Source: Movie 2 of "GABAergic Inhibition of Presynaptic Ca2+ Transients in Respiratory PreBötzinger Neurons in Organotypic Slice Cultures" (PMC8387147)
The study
The authors use organotypic brainstem slice cultures from newborn NMRI mice containing the preBötzinger complex, a site that generates breathing rhythm. They image calcium in soma, dendrites and presynaptic terminals of its neurons and test GABA receptor ligands.

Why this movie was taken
It is part of the basic characterisation of the calcium signal, with no GABA drug. Whole cultures were transduced with AAV9 carrying the calcium sensor jGCaMP7s (synapsin promoter; brighter when calcium rises). One neuron, rhythmically active beforehand, is whole-cell patch-clamped in low-excitability solution, which stops the spontaneous rhythm, and given trains of 10-ms depolarising current pulses to evoke action potentials. Clips for 1, 5, 10, 20, 30 and 40 pulses are joined in order; the pulse number is printed top left. Left: low magnification, grey scale, scale bar 25 µm. Right: zoom of the white box, with a few presynaptic terminals and a dendrite, in a colour lookup table with contrast set on the 40-pulse step, scale bar 5 µm. Wide-field imaging; the methods give 10 frames/s for evoked responses. No clock is printed.

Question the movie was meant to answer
Does the calcium signal in the neuron's compartments depend on the number of pulses, and how?

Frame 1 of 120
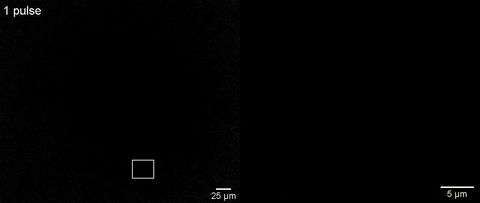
The preBötzinger neurons in this slice are quiet: low-excitability solution has stopped their spontaneous rhythm, and no soma, dendrite or terminal rises above the dark background in either view. In active networks, excitatory synapses and intrinsic currents recruit these neurons into bursts that drive breathing. Here a single neuron, rhythmic beforehand, is instead controlled through a patch pipette, so its spikes should depend on injected current.

Each 10-ms depolarisation is meant to trigger an action potential. In neurons generally, the spike travels down the axon and, to varying degrees, back into the dendrites, opening voltage-gated calcium channels. In terminals that calcium triggers transmitter release; pumps, exchangers and buffers then restore the low resting level. jGCaMP7s binds the calcium and brightens, but decays slowly, so closely spaced spikes should sum. The experiment asks how this signal grows from 1 to 40 pulses, and whether terminals and dendrite grow alike.

The label announces the single-pulse trial, but the frame cannot tell whether the pulse has been delivered. Darkness does not mean absent cells: many neurons should carry the sensor, but it is dim at low calcium, resting fluorescence has probably been subtracted, and the zoom contrast is set for 40 pulses, which could hide a small response.

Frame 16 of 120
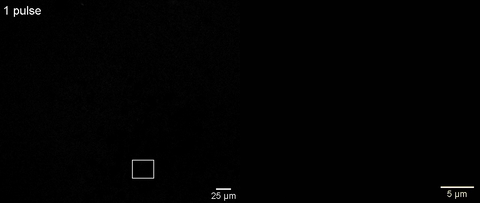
The patched neuron gives only a trace of a calcium response to the single pulse. Around frames 4 and 5 its soma rises just above the black background for about two frames, perhaps with one punctum some 160 µm away, and then sinks back; dendrites and the boxed terminals stay dark. So a spike was probably fired, and a single one lets in enough calcium for jGCaMP7s to report, but barely at this contrast, which in the box is set for 40 pulses. The surrounding preBötzinger network shows no burst, which fits low-excitability solution having stopped the rhythm.

One action potential opens calcium channels for only milliseconds, and buffers and pumps probably take up much of that small entry. The display floor hides anything smaller, so the dark dendrite and terminals do not show that calcium stayed at rest there. The background tissue then brightens slowly and diffusely without outlining a cell, which looks more like drift than firing. This trial serves as the low end for comparison with longer trains.

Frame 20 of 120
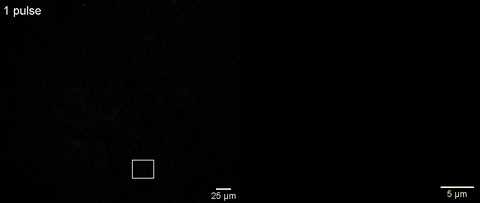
The patched neuron adds nothing after its brief trace of a response: its soma, branches and boxed terminals do not emerge again from the background. A very faint, roughly soma-sized patch, well over 100 µm from the soma that flickered early in the trial, is perhaps discernible in the last two frames, but it barely exceeds the noise. It could be slight activity in another labelled neuron, out-of-focus light in this wide-field view, or noise.

The trial ends here, so in the boxed processes any rise was too small to show at this contrast. That gives the low reference point, without excluding a small, spike-evoked calcium entry in dendrite and terminals like the one the soma just showed. The absence of a wider burst also suggests that the network remains suppressed, so larger signals in later trains could more plausibly be attributed to the injected current. The tissue as a whole is a little brighter than at mid-trial, and the neuron's outline does not differ from it.

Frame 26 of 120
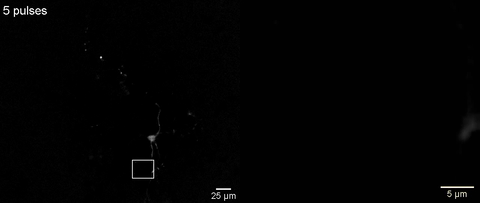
Five pulses drive calcium up throughout the patched neuron. The soma, several dendrites and scattered puncta rise together from barely detectable to a peak within about two frames, then dim markedly. Spikes probably spread through the cell and open voltage-gated channels, with calcium from successive spikes summing until jGCaMP7s reports it. The puncta, some roughly 200 µm from the soma, are probably presynaptic terminals along its axon; their simultaneous appearance fits propagated spikes rather than diffusion of calcium from the soma.

In the box, a dendrite brightens most at a swelling or branch point, possibly with a terminal overlying it, while two small spots, probably terminals, respond only weakly. The dendrite is now fading as extrusion and buffering outpace entry and the sensor releases calcium, while one distant punctum stays bright.

No other soma lights up, so network recruitment is unlikely. The faint patch noted earlier lies well away from this soma, so it was not the patched cell body.

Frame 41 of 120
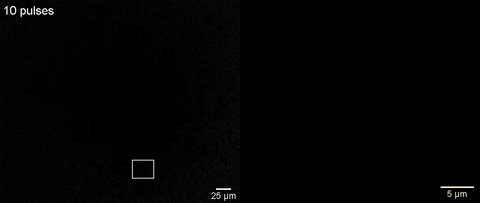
The patched neuron cleared its five-pulse calcium load quickly and returned to rest. Three frames after the previous view, only traces of the soma and the brightest distant punctum remain, and by frame 31 dendrites, soma and puncta have all sunk into the background. Once spiking stops, voltage-gated channels close, and buffers, pumps and exchangers probably lower calcium until jGCaMP7s releases it. The long-lasting punctum was also the brightest, so its persistence may reflect a larger peak rather than slower extrusion.

At 10 frames/s this fall would take about half a second, fast for jGCaMP7s, so frames may have been skipped or a dim tail hidden by the contrast.

No rebound or network burst follows. A faint soma-sized patch beyond the box late in the trial, with the patched cell dark, could be another neuron or noise. The ten-pulse trial therefore starts near baseline, with little visible carry-over to inflate its response.

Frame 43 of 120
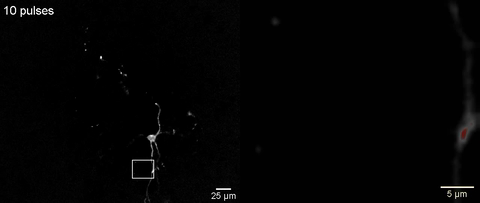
Ten pulses fill the same neuron with calcium again, starting from a dark baseline. The soma, proximal dendrite and perhaps one or two distant puncta are just discernible first, and one frame later the soma, dendrites and scattered puncta are all bright. That near-simultaneous onset again fits spikes propagating through the cell and opening voltage-gated channels locally. The same branches and puncta reappear, so recruitment is repeatable and follows this neuron's own arbor; no second soma joins.

Calcium signals differ between compartments. In the box, the dendrite's swelling or branch point is the hot spot, above the thinner shaft, while the two probable terminals glow only weakly. Several distant puncta are far brighter than those two, so terminals probably vary in channel density, volume, buffering or sensor content, though focus could contribute. The dendrite is still well below the 40-pulse scale maximum, and this rise may not have peaked, so its size cannot yet be compared with the five-pulse response.

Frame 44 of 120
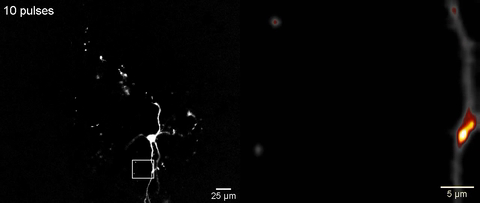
The neuron is still loading calcium, and ten pulses now visibly carry the signal beyond the five-pulse response. Within one frame the soma and main dendrites become intense, a thin side dendrite emerges, and more distant puncta join. Further spikes probably add calcium faster than it is cleared, although slow jGCaMP7s binding could prolong the rise after the last pulse.

The rise is steepest at the dendrite's hot spot, which now reaches the top of the display scale as two joined lobes, so the earlier remark that the dendrite lay well below maximum no longer holds there. The shaft a few micrometres away and the two probable terminals brighten only modestly. Such sharp confinement could reflect dense calcium channels, a thick branch point holding more sensor, or boutons overlying the dendrite; wide-field imaging cannot separate these. Because this spot is near the display limit, longer trains may be better judged from the shaft and terminals.

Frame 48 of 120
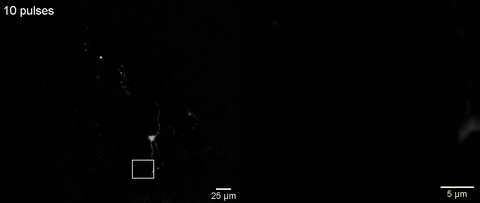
The neuron adds a little more calcium, peaks one frame later, and then clears it as entry gives way to removal. At the peak the hot spot is saturated across both lobes, and the shaft and upper terminal gain only slightly, so ten pulses clearly exceed five, though the hot spot's true maximum is hidden.

The decline is uneven. In its first frame the hot spot falls most and loses its saturated core, the shaft and lower terminal fall by about a third, and the upper terminal falls least; then all drop steeply, the two lobes separating into small foci before only a faint trace remains at the branch point. Steep local clearance, helped by diffusion into neighbouring dendrite, could explain this. The lower terminal vanishes and the upper one almost does.

The soma outlasts the thin dendrites, as expected where little membrane serves a large volume, although its signal also began high. The same distant punctum persists as after five pulses, so its persistence is reproducible. This three-frame fall again seems fast for jGCaMP7s, making skipped frames plausible. A small round body some 95 µm from the soma peaks one frame after the neuron; it also glowed after the five-pulse response, when the neuron was dark, so it probably belongs to another cell.

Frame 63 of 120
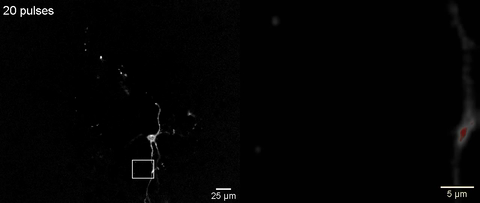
The neuron returned to a dark baseline after ten pulses, stayed there for the rest of that trial, and is now loading calcium again under the 20-pulse train. No soma, dendrite or punctum remained three frames after the last view, so little visible calcium carries over. Late in that trial the soma and dendrites even stood out as a dark outline against tissue that had slowly brightened; no such outline followed the single pulse, although the tissue brightened then too. Calcium or sensor signal may have dipped below the subtracted baseline after the train, through continued extrusion or bleaching. Within two frames of a dark start, the soma, several dendrites and the distant puncta are bright together, again fitting propagated spikes opening local channels.

The boxed dendrite, its branch point and both probable terminals stand at almost the same level as at the matching third frame of the ten-pulse clip. That is expected if both trains use the same pulse rate, so that the neuron has fired about equally often by now; any effect of the extra pulses must appear in the peaks.

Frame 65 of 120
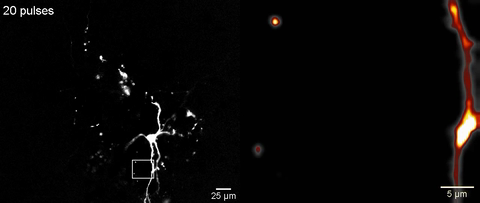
Twenty pulses push far more calcium into the patched neuron than its compartments have shown so far, and the signal is still climbing. Spikes probably keep admitting calcium faster than it is cleared, so each adds to the last, although slow jGCaMP7s binding may help prolong the rise.

The branch point leads, reaching a flat maximal core within one frame and widening in the next, while a side branch emerges from it. The shaft follows a frame later and stays weaker. The core was already at the display ceiling at ten pulses, so its peak cannot be compared directly, but the saturated area is now more than three times larger.

The two probable terminals now respond differently. The upper one climbs steeply at each frame, while the lower only becomes moderate, so terminals in the same box appear to differ in calcium entry, buffering, sensor content or focus. Across the arbor, more puncta and thin, beaded, probably axonal strands become detectable, still without a clear second soma.

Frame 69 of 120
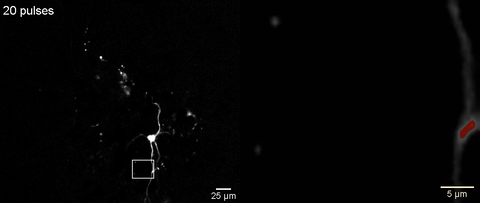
The neuron's calcium reaches a short plateau, with entry and removal probably near balance, and then falls steeply as the load is cleared. The shaft and upper terminal gain slightly for one frame, slip back in the next, then drop sharply over two frames. The upper terminal peaks close to the display maximum, well above its ten-pulse level, while the lower stays moderate. Twenty pulses therefore clearly exceed ten in these unclipped compartments, and the two terminals differ in amplitude yet fall together.

The branch point's saturated core narrows as the shaft begins to fade, so clipping conceals its earliest decline. It shrinks to a narrow bar and is the last boxed structure to fade, perhaps because it started higher, or because its thicker volume clears slowly.

Across the arbor, thin axonal strands and faint puncta disappear first, while the soma, main dendrites and brightest distant puncta persist. The patches beside the soma fade with the neuron. One small punctum about 200 µm away instead brightens as the neuron falls, so it probably belongs to another cell with activity of its own. Again, this fall seems fast for jGCaMP7s, so skipped frames remain plausible.

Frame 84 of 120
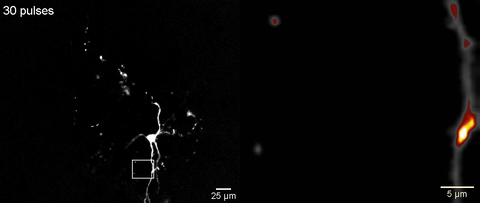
The neuron cleared its 20-pulse calcium load, rested, and is now loading again under 30 pulses. Two frames after the last view, little more than the soma, the brightest distant punctum and a trace at the branch point remained; the arbor was essentially dark before the new train, so visible residual calcium adds little. During the rest the soma and dendrites again stood out darker than the slowly brightening tissue, as after ten pulses, while the lone punctum that had brightened late kept glowing, as another cell's process would. Now soma, dendrites and puncta are bright again, with no clear second soma.

The boxed compartments climb along almost the same course as in the 20-pulse train. At this fourth frame the branch point has just reached the display ceiling in a small core, two small sites along the shaft and the upper terminal's core enter the coloured range, and the lower terminal remains weak, all still well below their 20-pulse peaks. The same climb fits a shared pulse rate.

Calcium stays unevenly distributed, perhaps through local differences in channels, volume or sensor content. Whether ten more pulses add height will show at the peak.

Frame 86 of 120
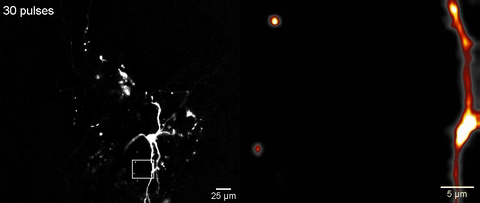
Thirty pulses load the patched neuron a little beyond its 20-pulse peak, with calcium entry still outrunning clearance, though by a shrinking margin. Most boxed compartments jump in the first frame and gain less in the second, as expected when stronger pumping and extrusion begin to match entry; partial jGCaMP7s saturation could add to this at the brightest sites.

The branch point is at the top of the scale over about the same area as at 20 pulses, so further growth there would be hidden. Along the dendrite, the two local hot sites lead and the shaft between them and the branch point follows, becoming continuous only in the second frame, while a side branch fills. The hot sites and both terminals now stand modestly above their 20-pulse peaks, but the shaft hardly differs. The upper terminal is close to the display maximum, whereas the lower stays in the first coloured band. Compared with the large step from ten to 20, the added pulses bring much less.

Farther out, thin, beaded, probably axonal strands reappear, again without a clear second soma.

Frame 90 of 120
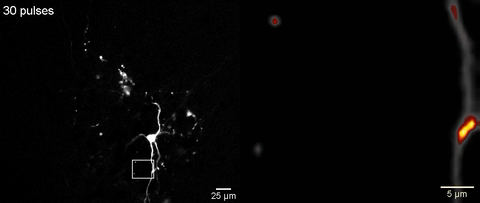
The neuron's calcium reaches its 30-pulse plateau and then collapses, as removal overtakes entry when spiking presumably ends. For one frame the boxed compartments barely change, so entry and clearance are probably near balance, with possible sensor saturation at the brightest site. The dendrite's two hot sites then slip first, while the upper terminal holds its near-maximal core for another frame; steep decline follows in both. That one-frame lag hints at slower clearance in this terminal, but its higher peak could also explain it.

The lower terminal, never more than weak, falls to a faint trace as the upper one dims, so the two terminals again differ mainly in amplitude. The branch point narrows, then drops below the display maximum and remains the brightest boxed structure, consistent with its larger load.

Across the arbor, thin dendrites and many puncta dim, while the soma and main dendrites stay bright. A faint, soma-sized patch about 55 µm from the soma brightens as the neuron falls, at the place where one glowed late in the five-pulse trial. It is probably another neuron, either firing on its own or weakly recruited after a delay; no wider burst follows.

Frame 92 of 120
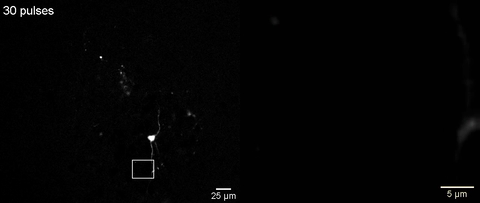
The neuron is still clearing its 30-pulse load, and its thin processes do so much faster than its cell body. In the first frame the branch point drops from near the top of the scale to the lowest coloured band, and in the next it fades to a dim trace, still brighter than the nearly invisible shaft. The steepest fall is thus where the signal was highest, as expected if extrusion, buffering and diffusion into neighbouring dendrite act together. Cooperative calcium binding by jGCaMP7s could steepen it further. The larger load causes no obvious slowing in dendrites and terminals, so removal does not seem overwhelmed there, although possible skipped frames prevent a true rate estimate.

The upper terminal fades alongside the shaft, so its earlier one-frame lag gives little support for slower clearance there. The lower terminal is almost gone.

The soma stays bright while its dendrites thin out, fitting its larger volume per membrane area, though display clipping may hide its early decline. The same distant punctum outlasts its neighbours again. The faint soma-sized patch that lit up during the collapse now fades too, so its activity was brief.

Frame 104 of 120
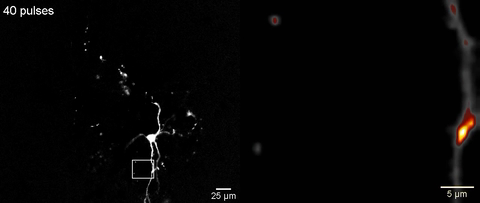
The neuron clears its 30-pulse load completely and is now refilling under 40 pulses. The soma is the last to fade, and more slowly than after short trains: it keeps some 40 to 45% of its signal from frame to frame, against about 30 to 35% after five and ten pulses. The larger load probably fills buffers or slows removal in the cell body. The arbor then turns darker than the surrounding tissue, as after the previous trains, supporting the earlier guess that resting fluorescence was subtracted. The tissue has brightened meanwhile, but the neuron has not followed it, so calcium or sensor signal may have slipped below that reference, through continued extrusion or bleaching. Visible carry-over is unlikely to inflate this response.

After only the faintest dendritic trace, the soma, several dendrites, distant puncta and beaded, probably axonal strands are bright together, again fitting propagated spikes. No clear second soma joins.

The branch point leads, its core already near the top of the scale, while two shaft sites and the upper terminal just enter the coloured range and the lower terminal stays weak. This resembles the matching early moment at 30 pulses, as expected if the trains share a pulse rate and differ mainly in duration. Any extra effect of 40 pulses must therefore show in the coming peak.

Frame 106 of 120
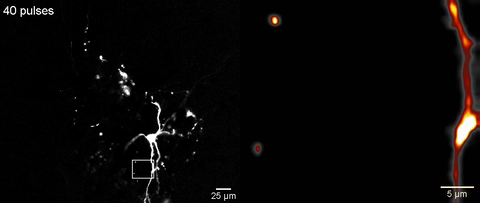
The neuron is approaching its 40-pulse peak, with calcium entry still ahead of removal but by a narrowing margin. Most boxed compartments jump in the first frame and gain less in the second, the same slowing course as at 30 pulses. Extrusion that speeds up as calcium rises probably explains it, with sensor saturation possible at the brightest sites.

The branch point hits the display ceiling in the first frame, so its further growth is hidden. The dendritic shaft fills from its local hot sites and from the branch point, and a dim gap between them closes one frame later; diffusion could help, but slower local entry crossing a display threshold would look the same. The upper terminal's core nears the maximum while the lower stays in the first coloured band, so their difference persists at the strongest train.

Long, hair-thin processes, probably axon, now emerge far from the soma, without a clear second soma. The response so far resembles 30 pulses, so added pulses may be bringing diminishing returns; the peak must confirm this.

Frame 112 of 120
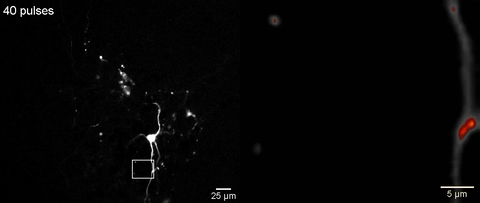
The neuron holds its 40-pulse calcium plateau for several frames, then clears it. The boxed compartments gain little after the previous view, so the peak is no higher than at 30 pulses and, in the terminals and the dendrite's hot sites, slightly lower. The extra pulses mainly delay the collapse, by about two frames, the same delay as from 20 to 30 pulses. That is what a fixed pulse rate would give once entry and removal had balanced, although the branch point's ceiling is hidden and sensor saturation may contribute.

The dendrite's hot sites, and then both terminals, sag gently before the steep fall. Spiking may still be continuing then, with calcium channels inactivating, some spikes failing or extrusion strengthening; bleaching could also lower the signal, and voltage is not shown, so these remain guesses. The shaft and upper terminal then fade steeply together, and the branch point shrinks into two foci that drop to the lower coloured bands.

The soma and brightest distant punctum again outlast the thinner dendrites, with no sign of network recruitment.

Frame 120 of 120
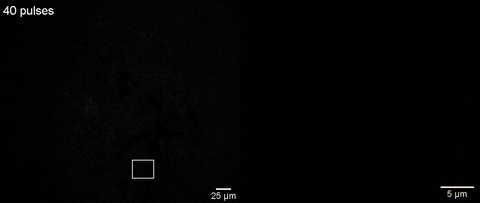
The neuron clears its 40-pulse load completely, thin processes first and cell body last. The branch point halves in one frame and is nearly gone in the next, while the lower terminal vanishes at once and the upper one fades. Soon only the soma, a few distant puncta and the faintest branch-point trace remain. The brightest punctum then goes, leaving a shrinking spot in the soma, as expected where little membrane serves a large volume.

The soma, dendrites and a cluster of probable terminals end darker than the surrounding tissue, as they did after the earlier multi-pulse trains but not after the single pulse. Extrusion still running after the load could pull calcium below its starting level, but bleaching of the active sensor would look similar. Faint, diffuse patches away from the soma may be other neurons or out-of-focus light; no network burst follows.

Across trials, calcium rose from a bare trace in the soma at one pulse, steeply up to 20, a little more at 30, and no higher at 40, where the plateau only lasted longer. Dendrite and terminals share this dependence but differ in amplitude, perhaps through local channels, volume, buffering or sensor content.

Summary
In this patched preBötzinger neuron, injected current replaces rhythmic drive. Spikes probably spread through dendrites and axon, opening voltage-gated calcium channels; jGCaMP7s reports the calcium until buffers, pumps and exchangers remove it. Voltage is not shown. At 10 frames/s each 20-frame clip would last 2 s, but the very fast decays suggest skipped frames, so frame numbers are safer than times.

One pulse evoked only a trace in the soma, perhaps with one distant punctum (frames 4–5). Five pulses briefly lit soma, dendrites and distant puncta, probably terminals (frames 23–28). Ten pulses raised calcium further (42–51), and 20 much further, with beaded, probably axonal strands appearing (62–71). Thirty pulses reached a slightly higher plateau (about 86–88), and 40 a longer but no higher one (106–109). Early frames of the trains from ten pulses up nearly coincide, and each ten pulses added beyond that delay the collapse by about two frames, as a fixed pulse rate would. After each of these longer trains thin processes emptied first, while the soma and one distant punctum lasted longest; the soma cleared more slowly after long trains. The arbor was nearly dark before each train. A few faint spots, including a soma-sized patch (37–40, 89–92), a small round body (28–33, 44–49) and a lone punctum (67–80, 92–100), lit up out of step with the trains, so a few other cells were weakly active; no network burst occurred, and the main responses fit this neuron's own spiking.

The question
Yes: calcium depends on pulse number in soma, dendrites and probable terminals, rising steeply and then flattening. One pulse is barely detectable, in the soma only with confidence (4–5), five weak (24–25), ten stronger (44–45) and 20 much stronger (65–66). Thirty adds a modest step in terminals and the dendrite's hot sites and almost none in the shaft (86–87). Forty adds no height, with boxed signals even slightly lower, and mainly prolongs the plateau (106–109). Dendrite and terminals share this dependence but differ in amplitude.

The movie answers clearly for direction and partly for the curve. Display limits hide small responses, and the branch point reaches the ceiling from ten pulses on; the low-magnification soma is clipped from ten pulses too. Sensor saturation, bleaching or failed spikes could contribute to flattening. It shows one neuron, without spike recordings.

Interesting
1. Two probable terminals in the box respond very differently at every multi-pulse strength (frames 65, 86, 106), and one distant punctum repeatedly outlasts its neighbours. Terminals may differ in channel density, volume or clearance, and so perhaps in release. The difference is clear, its cause uncertain. A co-expressed calcium-insensitive marker, confocal imaging and a glutamate release sensor would test this.

2. The dendritic branch point leads every visible boxed response (43, 65, 86). It could be a calcium channel cluster, a thicker volume holding more sensor, or boutons lying over the dendrite. I am confident of the hot spot, not of its origin. Two-photon imaging, a volume dye and local channel block could separate these.

3. The neuron, and after longer trains a cluster of probable terminals, end darker than surrounding tissue after multi-pulse trains (partly after five, frame 39; clearly at 60, 80, 99 and 120), but not after one pulse (20). The tissue brightens slowly in every trial, so drift sets the backdrop, yet the neuron's failure to follow it depends on its activity. Calcium may undershoot through continued extrusion, or active sensor may bleach; the display floor hides the depth. Raw fluorescence, unstimulated illumination controls and pump or exchanger inhibitors would help decide.

